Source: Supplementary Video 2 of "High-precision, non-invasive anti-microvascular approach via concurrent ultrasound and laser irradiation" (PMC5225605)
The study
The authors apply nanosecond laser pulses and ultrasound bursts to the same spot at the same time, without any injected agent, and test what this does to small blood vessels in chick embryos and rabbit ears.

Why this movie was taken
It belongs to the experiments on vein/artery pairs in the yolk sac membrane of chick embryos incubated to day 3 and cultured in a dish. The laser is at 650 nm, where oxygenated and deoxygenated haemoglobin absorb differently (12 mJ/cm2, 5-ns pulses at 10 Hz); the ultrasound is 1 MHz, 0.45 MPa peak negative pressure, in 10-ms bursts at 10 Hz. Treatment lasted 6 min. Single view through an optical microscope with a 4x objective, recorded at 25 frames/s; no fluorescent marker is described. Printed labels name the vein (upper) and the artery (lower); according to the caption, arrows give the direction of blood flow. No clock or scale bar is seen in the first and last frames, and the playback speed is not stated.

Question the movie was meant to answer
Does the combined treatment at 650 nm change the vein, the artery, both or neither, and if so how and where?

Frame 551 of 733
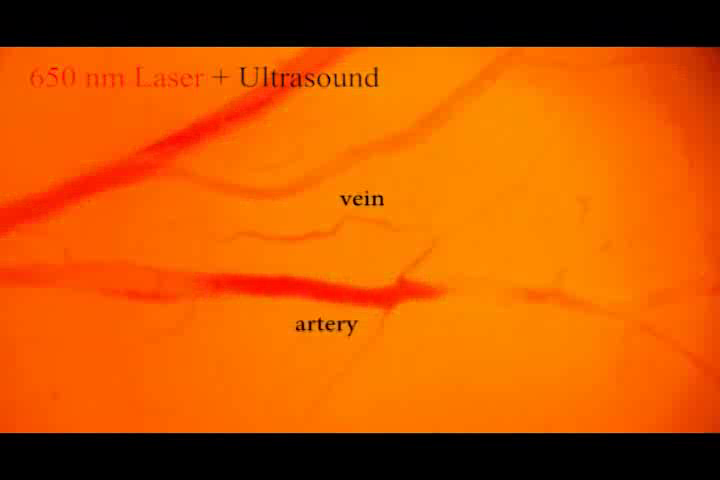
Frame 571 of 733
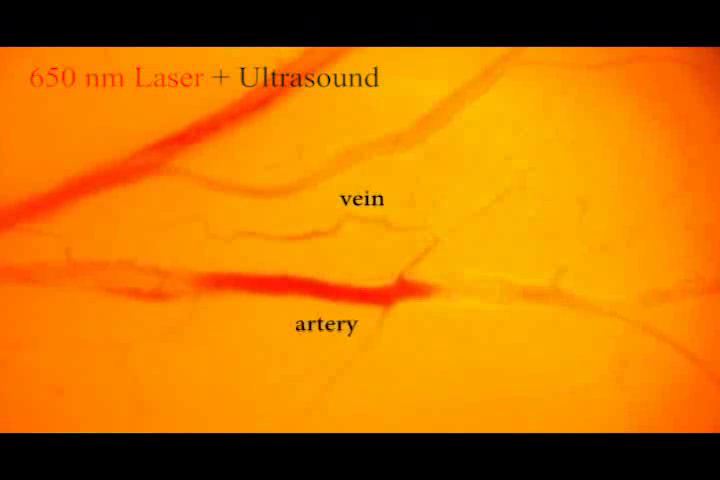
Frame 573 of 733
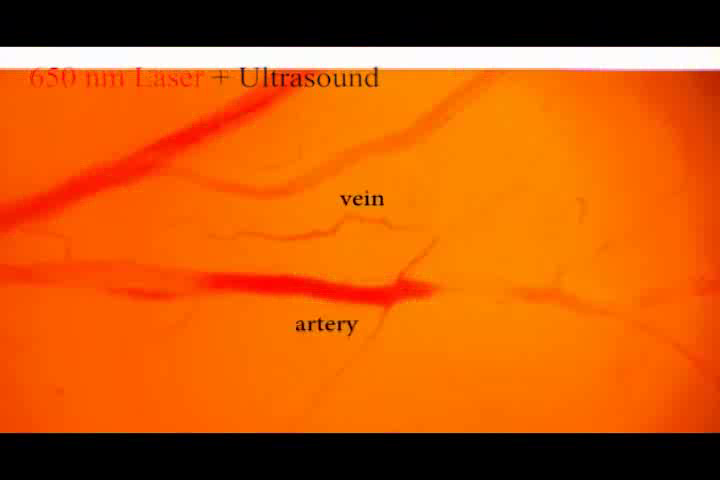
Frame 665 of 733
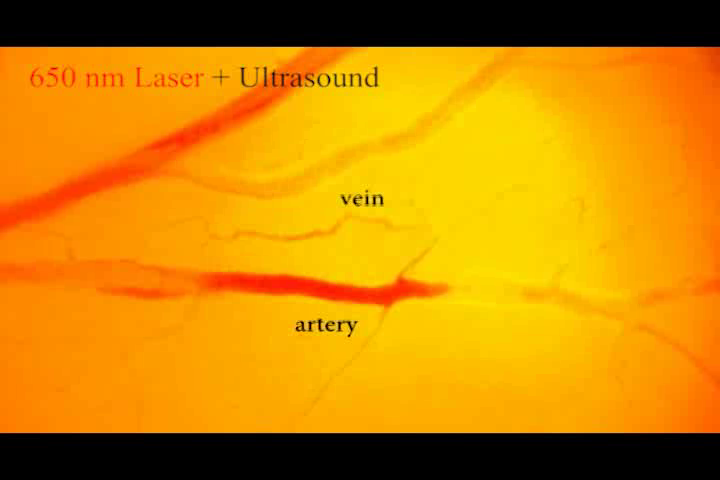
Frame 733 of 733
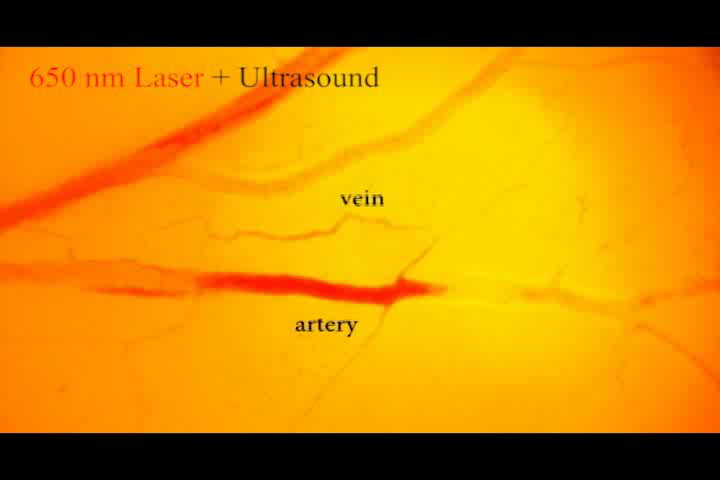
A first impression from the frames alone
The packed column slides to and fro with a pulse but the stretch beyond does not refill. Seen: once the light steadies, the column's tip passes the branch and draws back about every 28 frames while the branch stays put. The column's rear thins as the tip advances. The tip reaches farther near frames 691-712 than around 649, and the stretch beyond stays pale. Inference: arterial pressure still reaches the obstruction and the red cells move partly as a body, so the column is compliant or loosely held and not a rigid clot stuck to the wall. The growing reach could mean that the stop is yielding, or could be beat-to-beat variation over only a few cycles. The background describes no such movement. A heartbeat is the likely driver but is not recorded.

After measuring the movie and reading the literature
The artery's blood clot sways with a pulse
In one treated chick artery, the front of the dark red-cell plug slides forward and back about every 29 movie frames for five beats and reaches slightly farther each time, so at least its two ends can move, although the stretch just beyond it stays empty to the end of the movie.

The treated artery ends up holding a dark, packed column of red cells around a small side branch, with an empty-looking stretch just downstream. The first reader saw the column's tip move to and fro. It does. From about frame 600, when the light steadies, the tip slides forward and back every 29 frames, by about 8 px at first and 15 px at the end, through five forward and four back extremes. The membrane is still: registration changes by at most 0.1 px across the field and under 1 px at the branch. Video compression refreshes every 12 frames and cannot make this rhythm. One correction: the tip never withdraws behind the branch.

The rear edge moves downstream with the tip, but less than half as far. When forward, the tip is thin and pale. This looks like deformable material pushed and recoiling, not a rigid piston. Whether the dense core moves cannot be told, because its colours are saturated. 'The red cells move partly as a body' is therefore possible but not shown; loose cells at both ends of a fixed core would look much the same.

The likely driver is the heart, but that is inference. If playback is real time, the rate is about 52 per minute, slow for this stage though possible in a cooled embryo (general knowledge). I found no pulse in the artery upstream and no rate before treatment or in Video 1. Laser and ultrasound repeat at 10 Hz and flicker has ended, so direct forcing is unlikely.

The reach grows at the paler front levels in all five forward and four back extremes. Against real yielding, the denser front levels do not rise steadily and the rear's back positions do not advance. The first peak also straddles the light change. The empty stretch does not refill. The paper's after photograph, Fig. 3e, shows the front about 35 px farther on than the movie's farthest beat (by eye), but its timing is unknown and exposure may matter. I put genuine advance at even odds.

The paper scores the occlusion; I found no mention of pulsation or advance in the text read, Fig. 3 or supplement captions. No other movie opened has an occluded artery, so this is one vessel of the ten treated at this dose. Searches found stasis and thrombosis relatives but no direct match. A pulsing column above a blockage is ordinary physiology. The useful point is narrower: in this vessel, the ends of the induced plug were still mobile when filming stopped. Filming several occluded arteries for minutes, with the heart in view and shorter exposure of the core, would decide the rest.

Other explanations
1. Membrane or stage movement: excluded; <=0.1 px over the field, at most 0.8 px at the branch, against 8-15 px at the tip.
2. Compression or lighting artefact: excluded for the tip; refresh is every 12 frames, motion is smooth between refreshes. A field-wide 29-frame brightness component of about 1% exists, far below 14% at the tip.
3. Only loose cells at the two ends move on a fixed core: 0.45, as likely as whole-plug movement. The unequal excursions and static-looking core fit; in-phase rear motion and the shift at x=370-410 point to some transmission. The core is untestable here.
4. Wall distension as the main cause: unlikely; width at x=210-270 changes <=0.35 px. It may supply part of the recoil.
5. Red cells leaking past the stop: not supported; x=464-510 does not darken. Plasma leak would be invisible.
6. Ultrasound or laser forcing: unlikely (0.05); both repeat at 10 Hz (2.5 frames) and no frame jumps follow 601. Aliasing cannot be wholly excluded since playback speed is unstated.
7. Growing reach is chance or slow wander: 0.5. Four clean rising peaks have order probability 1/24, five 1/120, with the threshold dependence counting against it.
8. A non-cardiac rhythm (for example embryo body movement or vessel contraction): 0.1; not testable without the embryo in view.

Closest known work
Nearest opened: PMC5225605, the source; same vessel, reports occlusion; what is left is the periodic motion of the plug's ends and its possible advance.
PMC12448061 (opened, keyword passages): later PUT in chicken wattle; perfusion stopped immediately and stayed stopped 7 days, later reperfusion said to be possible. No clot motion in the passages returned.
PMC2394288 (opened, keyword passages): drug-induced arteriolar constriction, stagnant erythrocytes, then haemolysis and thrombosis; similar stasis, different cause, no hit for oscillation or to-and-fro.
PMC2866318 (opened, keyword passages): chick day-4 vitelline artery ligation; no passage on pulsation at the stop returned.
PMC2664803 (search abstract only): heartbeat from blood movement in zebrafish caudal vessels; flow is open.
PMC12520524 (search abstract only): fibrin clots creep and fatigue under cyclic load; possible mechanism, not an embryo observation.
PMC6110758, PMC9675827 (search abstracts only): later PUT in rabbits; not checked for motion.
To-and-fro blood columns above a blockage are, from memory, ordinary physiology; I found no paper to cite for it.

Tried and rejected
Core translation by cross-correlation: saturated and low contrast, estimates scattered, uninformative. Pulse onset before frame 590: flicker, no rhythm recoverable. Pre-treatment heart rate from frame-difference energy in the main movie and Video 1: follows background and compression, no rate; Video 1 period scan dominated by slow trend. These failures are not evidence of no pulse: the same measure was not shown to detect a known one. Pulse in other vessels at 29 frames: matches background phase and size. First automatic centreline jumped to the label and was replaced by a hand-set line.

